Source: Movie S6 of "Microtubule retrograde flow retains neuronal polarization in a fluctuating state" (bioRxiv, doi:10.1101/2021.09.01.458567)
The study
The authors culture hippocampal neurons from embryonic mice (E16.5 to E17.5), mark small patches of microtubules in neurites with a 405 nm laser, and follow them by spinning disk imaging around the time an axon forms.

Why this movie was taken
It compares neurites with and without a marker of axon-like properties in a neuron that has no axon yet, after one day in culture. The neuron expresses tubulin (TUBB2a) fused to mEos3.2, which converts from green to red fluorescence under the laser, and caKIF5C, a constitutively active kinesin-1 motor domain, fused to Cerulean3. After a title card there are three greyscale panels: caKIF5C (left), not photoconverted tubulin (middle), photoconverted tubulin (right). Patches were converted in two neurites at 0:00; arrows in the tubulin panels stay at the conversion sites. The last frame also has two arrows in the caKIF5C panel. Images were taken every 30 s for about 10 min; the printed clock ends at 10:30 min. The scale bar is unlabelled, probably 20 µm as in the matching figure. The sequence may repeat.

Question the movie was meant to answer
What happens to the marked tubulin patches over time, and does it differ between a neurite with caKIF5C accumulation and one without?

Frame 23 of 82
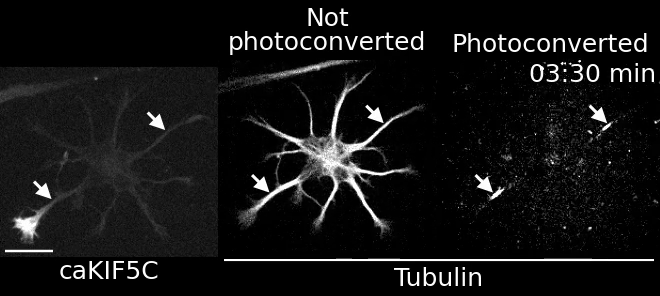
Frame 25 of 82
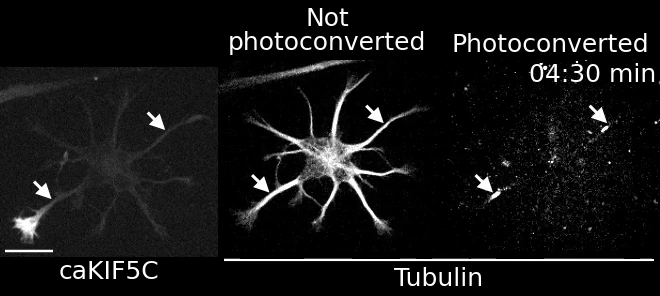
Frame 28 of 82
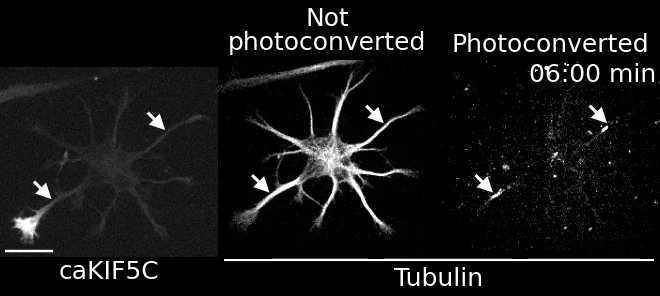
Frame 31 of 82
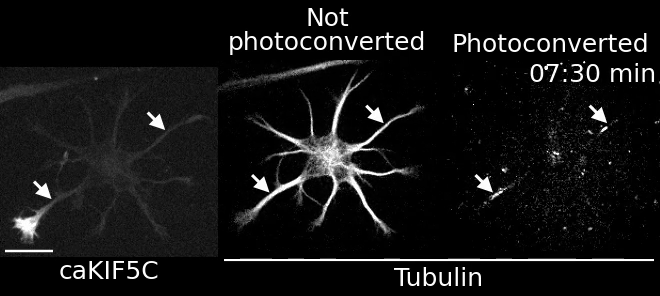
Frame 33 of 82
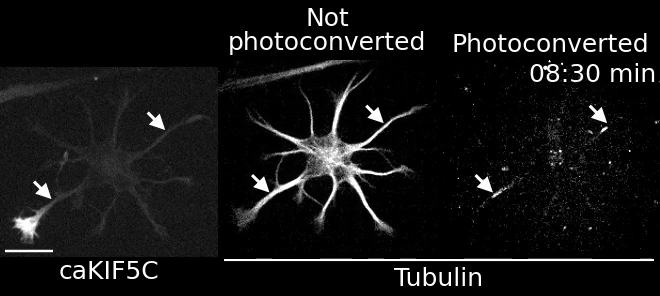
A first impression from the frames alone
The caKIF5C-rich array is held for about 7 min, then part slides soma-ward while part stays. Seen: the patch lengthens about a fixed centre by 3:30, thins and becomes beaded, and from about 7:30 its bulk shifts soma-ward by about 1.5 µm while a faint remainder stays at the arrow. Block transport, as in the other neurite, would not leave a remainder. Inference: the bundle may contain two microtubule populations, one anchored or crosslinked and one mobile, so reduced flow could mean a larger held fraction and not a slower drive. The signal is faint late, so uneven turnover or bleaching could mimic part of this.

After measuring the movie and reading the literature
Marked microtubule patch smears while drifting soma-ward
In one of two neurites rich in an axon-like marker, a laser-marked patch of microtubules smeared and drifted towards the cell body while fading signal stayed at the mark; why is untested.

Microtubules in young neurites slide towards the cell body. Did the marked microtubules in a caKIF5C-rich neurite slide as a block, or part with each other? The cause cannot be settled here: there is no single-microtubule or stability label, the early patch is saturated, and a free-shape two-component fit was not run.

What is seen is one patch. It smears, its centre creeps by 0.8 um until 7:30 and then moves to 1.8 um soma-ward by 10:00. Signal stays at the mark: 86 grey levels at 7:00 and 32 at 10:00, against 0.8 +/- 3.9 in background windows. In the sister neurite the site is nearly empty from 5:30. At 10:30 debris in the converted channel shifts by up to 2 px, so that time point is not relied on.

The count is 1 of 6 measured patches and 1 of 2 caKIF5C-rich neurites; four of four patches in S1 and S7 left the centre of their marks. That test would miss a remainder below 30% of the peak, and the S7 caKIF5C patch widened briefly. The axon patch of S3 is ambiguous by eye.

The fits do not choose. At 7:00-8:30 a static plus a moving copy beats one broad peak and nearly ties with a sloped one; over 9:00-10:30 a broad peak is better by about 5 AIC units, but over 9:00-9:30 by only 3. The distal edge recedes from its most spread position, yet ends only about 1.5 SD from where the mark began, so a held set is not excluded. Against a held set, the site share of the signal falls by a third or more by 10:00, and no lateral strip stays put.

Unequal speeds in a loosely coupled bundle, plus turnover and bleaching, is my preferred account (about 50%); two populations about 25%, uneven loss about 15%, imaging about 10%. These odds are judgement.

The authors' Fig. 3D shows the same smear without comment, and speeds came from a mid-point set by eye. The nearest paper opened, the published version PMC9635824, already reports that patches disperse both ways, faster without actin. Stable microtubules themselves flow retrogradely, so stable need not mean held. What is left as new is the shape history of one patch. Raw unsaturated data from many caKIF5C-rich neurites, with narrower marks and a stable-microtubule label, would decide.

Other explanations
1. Two populations, one anchored or crosslinked, one mobile (about 25%). For: the 7:00-8:30 fits; the late distal edge is not clearly away from the original edge. Some of the fading is shared: total falls 466 to 349 from 7:00 to 10:00. Against: the site share still falls from 0.28-0.37 to 0.19 by 10:00; no lateral strip with usable signal stays put, as arrow-side and central strips shift to 2.0 and 3.2 um by 10:30.
2. Uneven turnover or bleaching (about 15%). For: total falls 618 to 251. Against: the fixed level-40 soma-side edge goes from 2.6 to above 4 um from 9:30, so signal arrives there; the sister dims alike (628 to 194) without a remainder.
3. Display, red-channel shift, focus or neurite shape change as the whole cause (about 10%). For: clipping and the 10:30 debris shift. Against: the remainder and soma-ward shift are present before 10:30, and Fig. 3D shows the same smear.

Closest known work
Nearest: PMC9635824, the published version (opened by keyword). Same: same experiment (its Fig. 4D); says photoactivated patches dispersed both retrogradely and anterogradely more quickly after latrunculin A, so dispersal is already described. Its fig. S4 was not seen. Left as new: only the change of shape, with a fading remainder, of one patch in an untreated caKIF5C-rich neurite.
PMC9635826 (opened by keyword): the network moves as a whole in young neurites; Kinesin-1 is kept where retrograde flow is absent; anchoring arrests flow. No split within one patch in the passages read.
PMC12718633 (opened by keyword): stable microtubules flow retrogradely, median 0.15 um/min, and form bundles apart from labile ones. Differs: the stable class moves.
PMC5544698 (not opened, listing): bulk forward translocation.

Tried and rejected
Rigid translation with fading from 7:00: rejected (AIC 81.1 and 77.0 against 65-69). Remainder as background: rejected. Strict anchoring: disfavoured, not rejected, because the late distal edge is within about 1.5 SD of its original place. Whole-neuron drift: small in the unconverted channel, but the converted channel shifts at 10:30. Lateral strips: no held strip; the arrow-side strip may include arrow light and the third is too faint. First profile run crashed, repeated in a check. AIC used half the samples as the effective number by assumption; gaps under about 4 are not decisive. Not run: free-shape two-component fit; one call was left and was kept for filing.

